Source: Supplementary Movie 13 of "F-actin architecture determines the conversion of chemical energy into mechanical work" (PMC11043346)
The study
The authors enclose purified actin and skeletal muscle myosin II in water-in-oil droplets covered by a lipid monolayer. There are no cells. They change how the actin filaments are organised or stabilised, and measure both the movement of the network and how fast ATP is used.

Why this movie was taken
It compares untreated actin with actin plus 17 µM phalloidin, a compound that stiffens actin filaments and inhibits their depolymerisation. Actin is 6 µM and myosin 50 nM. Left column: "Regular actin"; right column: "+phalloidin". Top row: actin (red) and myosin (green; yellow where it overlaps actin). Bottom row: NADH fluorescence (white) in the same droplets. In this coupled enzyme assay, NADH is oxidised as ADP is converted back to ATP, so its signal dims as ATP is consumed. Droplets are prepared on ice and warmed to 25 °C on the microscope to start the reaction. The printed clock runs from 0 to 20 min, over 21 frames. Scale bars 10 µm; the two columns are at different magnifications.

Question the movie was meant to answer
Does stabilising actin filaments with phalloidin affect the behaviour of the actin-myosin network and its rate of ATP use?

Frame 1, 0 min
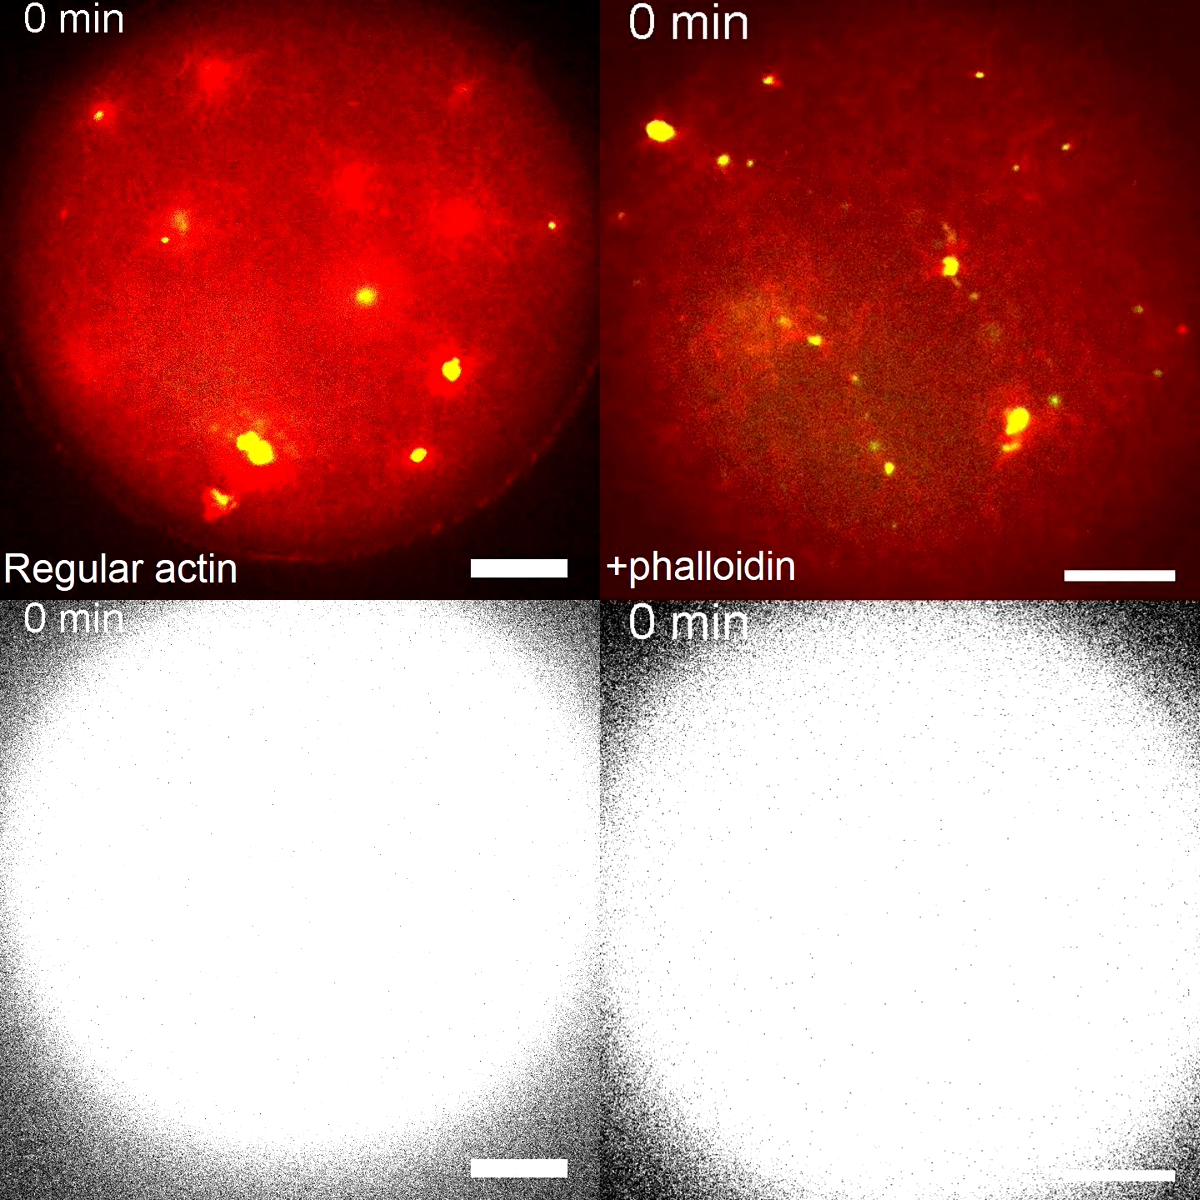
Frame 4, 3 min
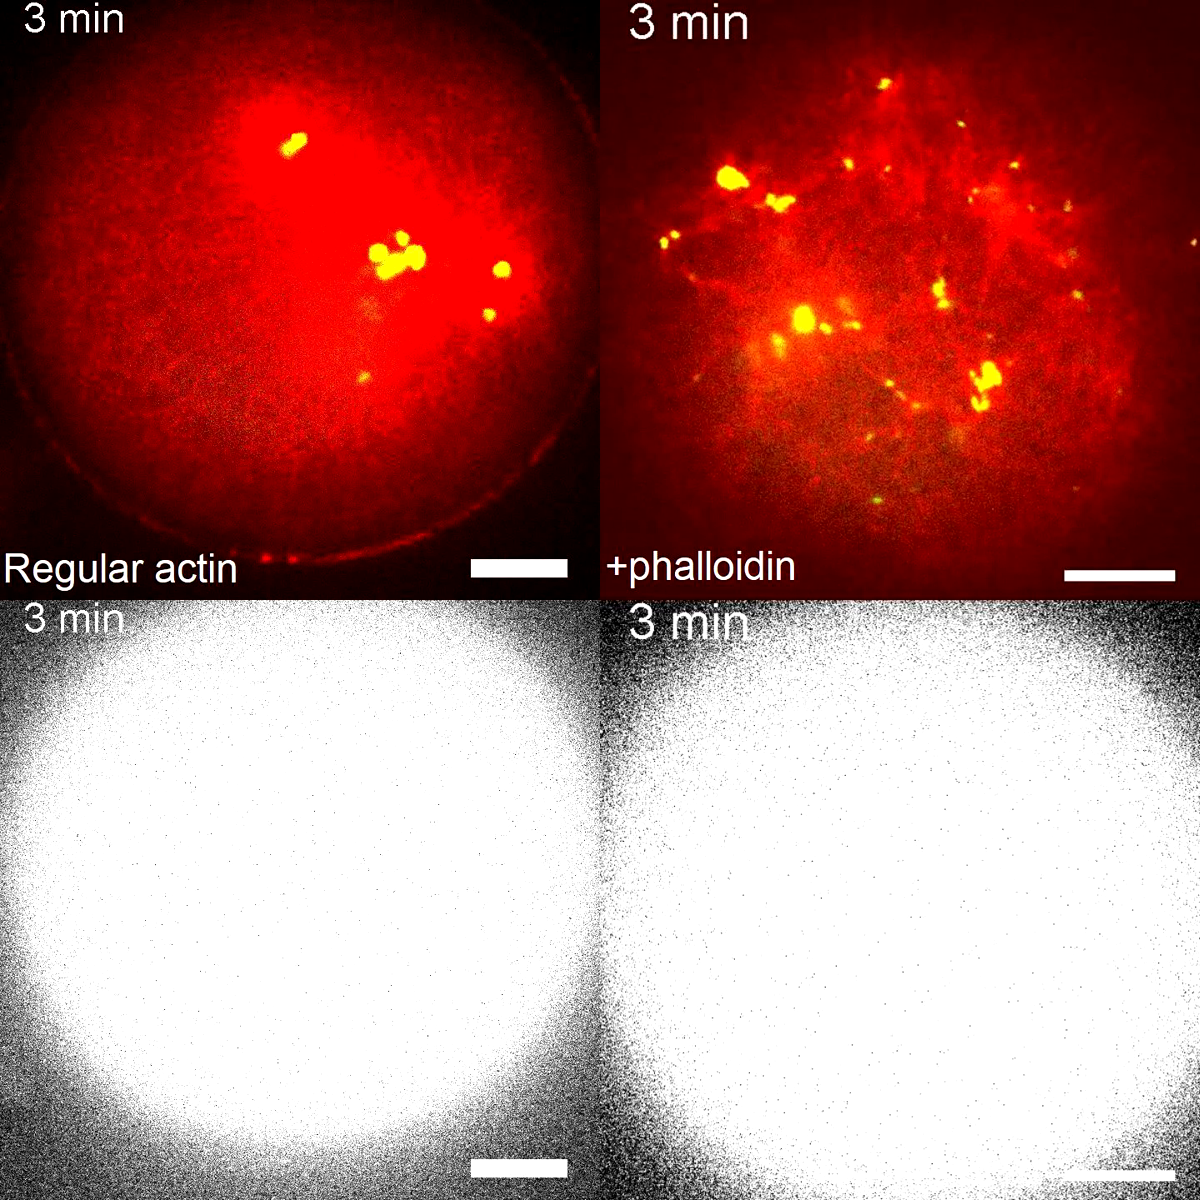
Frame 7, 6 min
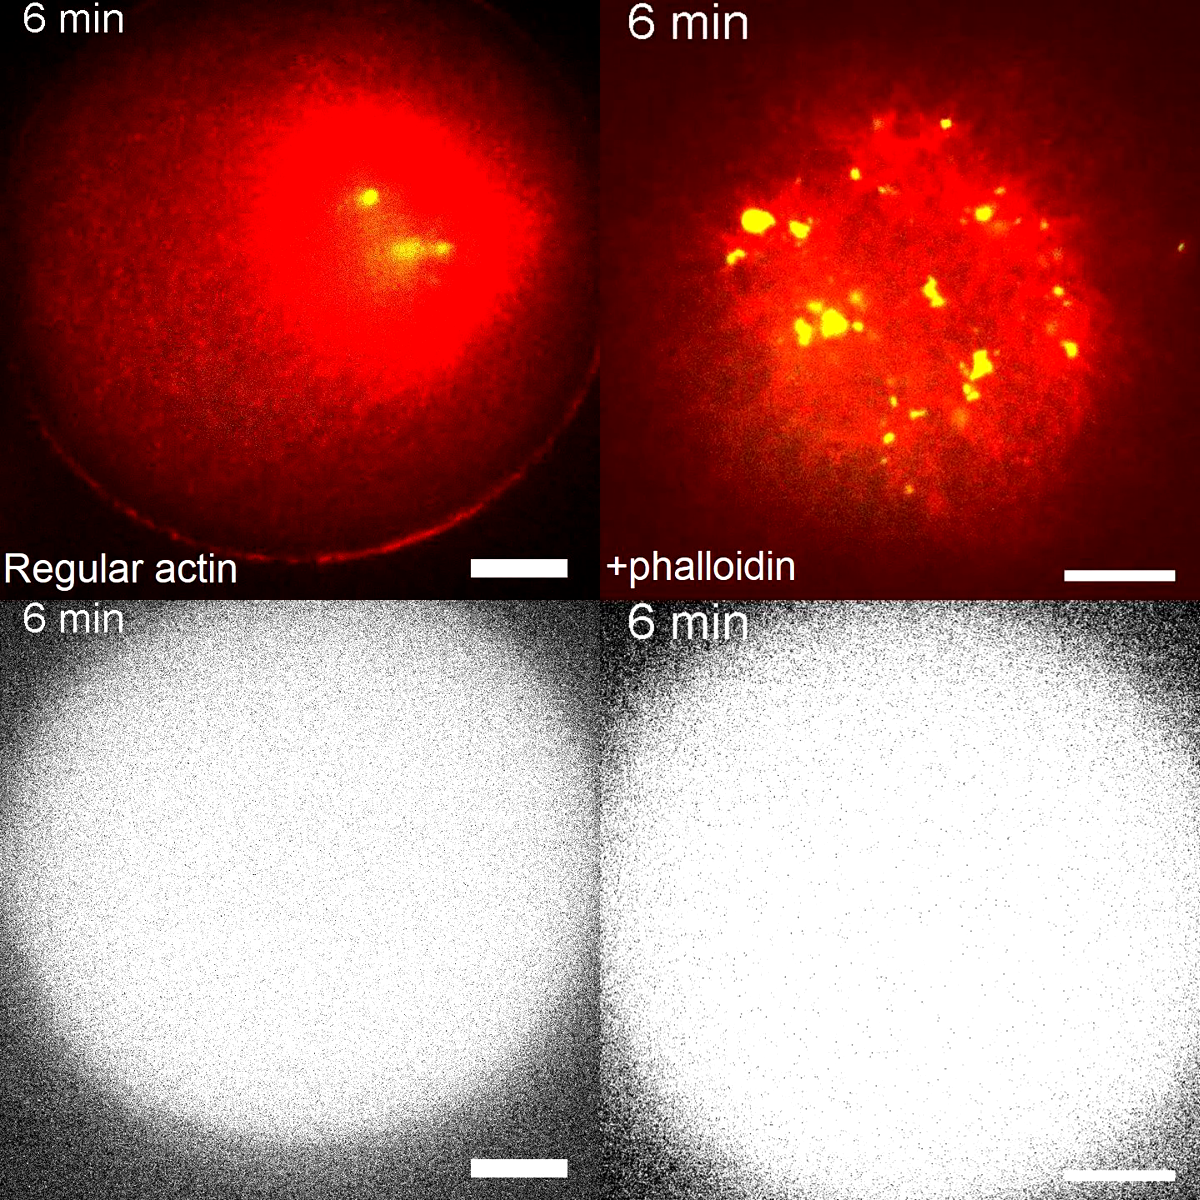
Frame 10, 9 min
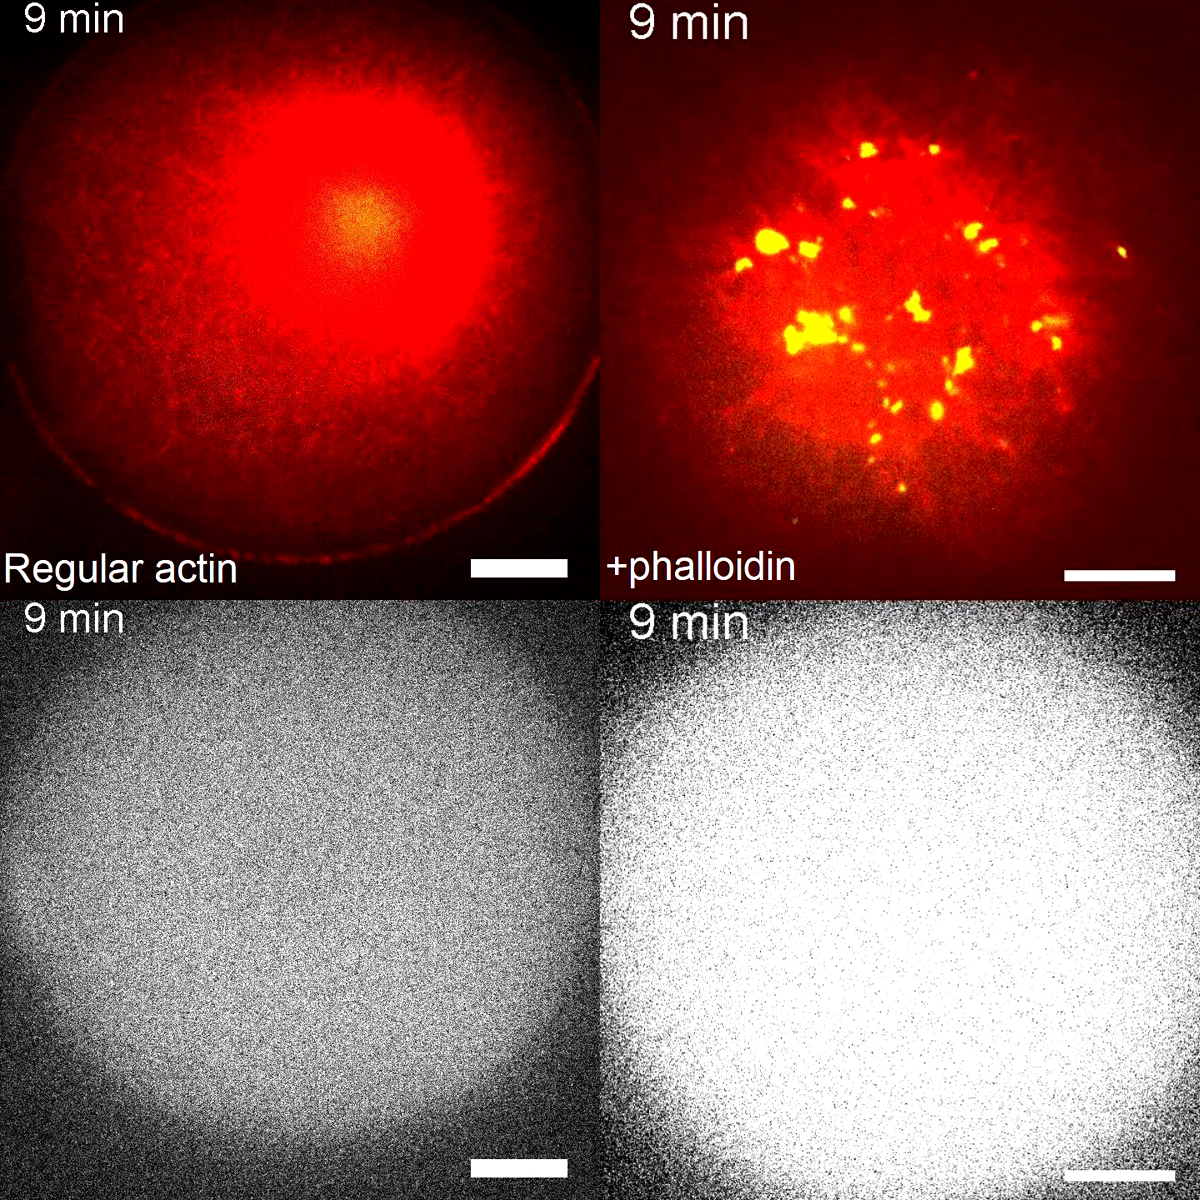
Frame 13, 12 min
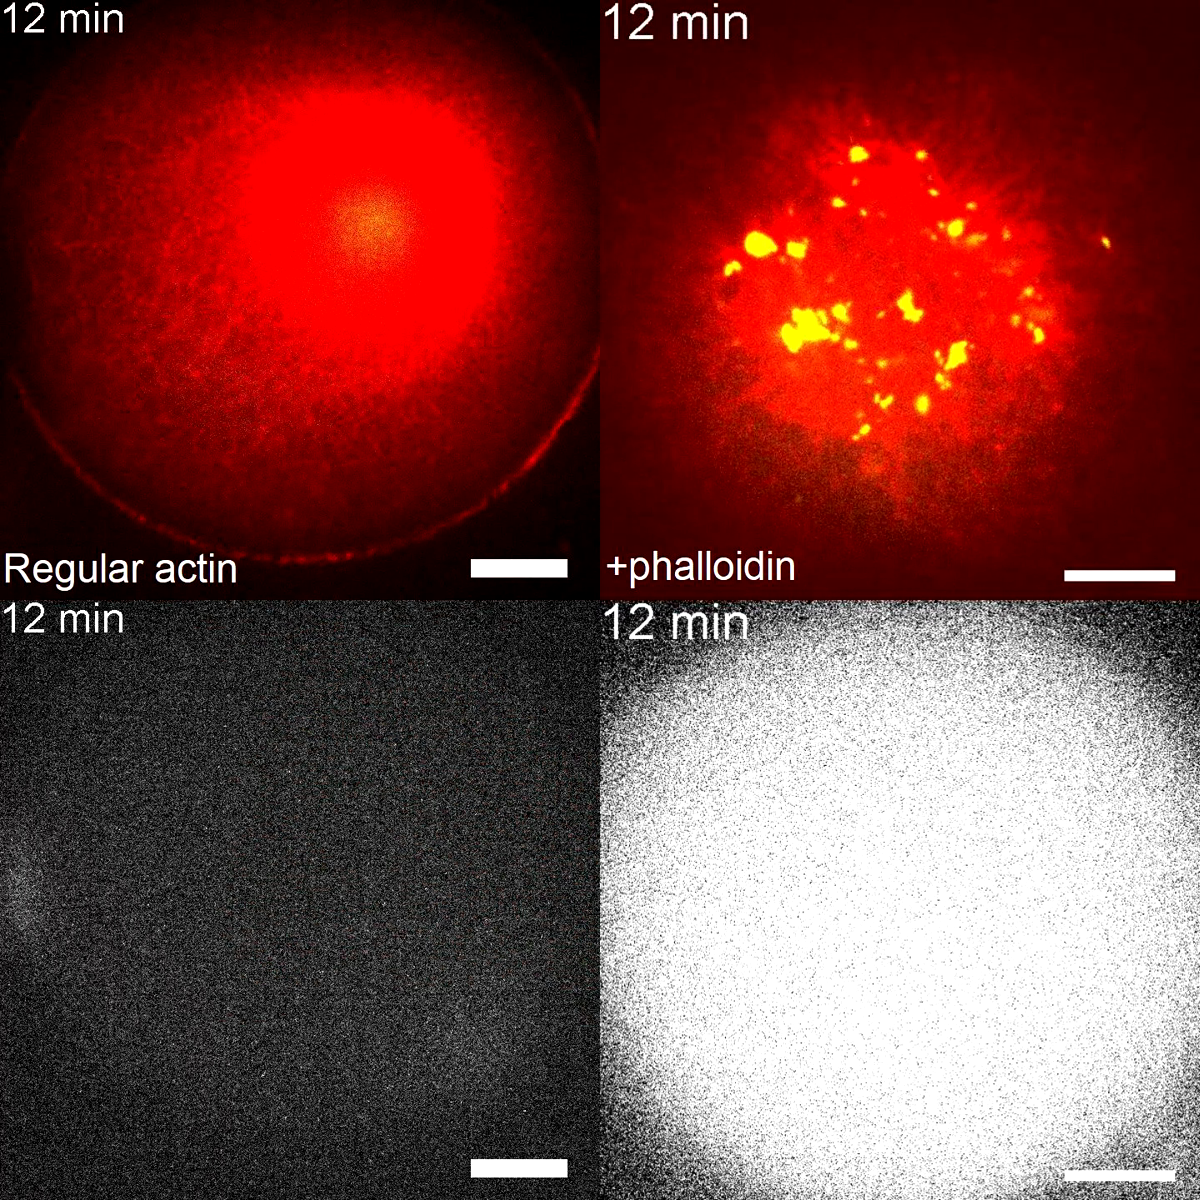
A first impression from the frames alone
Much slower NADH loss with phalloidin even though contraction starts on a similar schedule. Seen: both networks move most before about 6-7 min, but untreated NADH is gone by 13 min while much remains with phalloidin at 20 min. Inference: contraction and fuel cost are separable. Suppressed actin turnover, myosin-driven filament breakage that feeds turnover, or slower motor cycling on loaded stiff filaments could explain the gap. The companion movie with actin alone dims slowly, so basal turnover alone may be too small unless myosin accelerates it. Only one saturated droplet is shown per condition.

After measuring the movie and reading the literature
Stabilised actin still contracts but burns less ATP
When actin filaments are locked with phalloidin, purified myosin still pulls the network together but ATP is used two to three times more slowly, a result the source paper already reports, plots and tentatively explains.

The cause is untested: load, filament length, phosphate release and bulk ATPase with phalloidin are not measured, and the movies cannot supply them. The slow dimming itself is real, in 1 of 1 pair here and, in the paper, 9 of 9 phalloidin droplets against 3 of 3 untreated.

Untreated NADH reaches its floor at 13 min, while the phalloidin droplet is still partly saturated at 20 min. A clipping correction leaves roughly 45% of the signal with phalloidin; it passed a self-test up to about 90% clipping, so early values are rough. Unclipped light around the droplets agrees.

The contraction half needs narrowing. Both networks move from the first minute and most motion is early, but phalloidin condensation ends about 3 min later. On average the paper shows phalloidin contraction peaking near 6-7 min and untreated power highest at the start. 'Contraction is retained' holds; 'similar schedule' is only roughly true of this pair.

Basal actin turnover cannot explain the gap: actin alone uses 4.0 uM/min against 26 lost. Myosin-driven turnover would need about four exchanges of the actin pool per minute (inference). Slower myosin cycling is therefore likely, and load in a stiff network is the leading account. Evidence against a simple version: the 60 nM Arp2/3 droplet stops moving by 2 min yet has used its NADH by about 12 min, and foci persist in cofilin and Arp2/3 droplets that use up NADH. Five of nine phalloidin droplets sit near 10-12 uM/min, close to actin-alone plus myosin-alone, which equally fits direct inhibition.

The source paper contains the result. Supplementary Fig. 14 shows this pair and the rates 43.0 and 17.0 uM/min; the text offers the load and turnover explanation; Fig. 4a draws stabilised networks as low consumers.

Weaknesses concern size more than direction. The untreated set is one experiment, the displayed untreated droplet is shared with Movie 12, and the curves suggest an early ratio nearer 2 than 2.5 (by eye). The paper's larger untreated set averages 56.6 uM/min.

Only contraction per ATP with phalloidin is left unplotted, and the present data cannot decide it. The finding is already published, so I score it low.

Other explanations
1. Basal actin turnover cost: excluded as main cause (under 3%). Actin alone 4.0 against a gap of 26 uM/min.
2. Myosin-accelerated turnover: about 7%. Needs about four exchanges of the 6 uM actin pool per minute (inference). For: gelsolin droplet loses NADH fast, but severing also frees myosin. Against: phalloidin-labelled filaments are still fragmented by myosin in PMC3545444.
3. Direct effect of phalloidin on actin-activated ATPase: about 20%. Fits the five droplets near 10-12 uM/min. Against: contraction persists. No control in the paper; searches found no measurement.
4. Myosin locked in foci: about 10%. For: foci reach 2% of area and persist with phalloidin but vanish untreated. Against: foci persist in cofilin and Arp2/3 droplets whose NADH is used up. Green scaling may differ.
5. Batch or assay artefact explaining much of the gap: about 15%. For: untreated set is one experiment, so the p<0.01 treats droplets as independent; phalloidin rates are widely spread (about 10-32). Against: the paper's larger untreated set is 56.6 +/- 19.4 uM/min (n=10, N=4).

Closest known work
Nearest: PMC11043346, the source (opened): same finding, numbers and explanation; nothing in the observation is left as new. Only a contraction-per-ATP value for phalloidin is absent.
PMC3545444 (opened, passages): myosin fragments and compacts phalloidin-labelled membrane-bound actin; same motor compaction of stabilised actin; I saw no ATP-rate measurement in the passages read.
PMC12045635 (opened, passages): inhibitors including jasplakinolide put actin remodelling under 5% of oyster cell energy budget; agrees basal turnover is cheap, but in cells.
PMC7846802 (opened; no match for phalloidin, NADH or ATP consumption): abstract describes myosin-stress nicking and repair of filaments.
PMC5584170 (abstract only): turnover or stabilisation and ring contraction.

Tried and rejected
Clipping as whole cause: rejected by clipping-corrected estimate and unclipped halo. Bleaching: NADH-only control is flat after correction and stays bright in Movie 1. Basal actin turnover: too small. Immobility or foci as sufficient cause: 60 nM Arp2/3 argues against. My first statement that all Arp2/3 networks barely move was wrong: the 300 nM droplet moves at 3.2 um/min at first, 0.6 by 6 min. Untreated affine strain rates are erratic, and TV-L1 flow was not used for speeds.

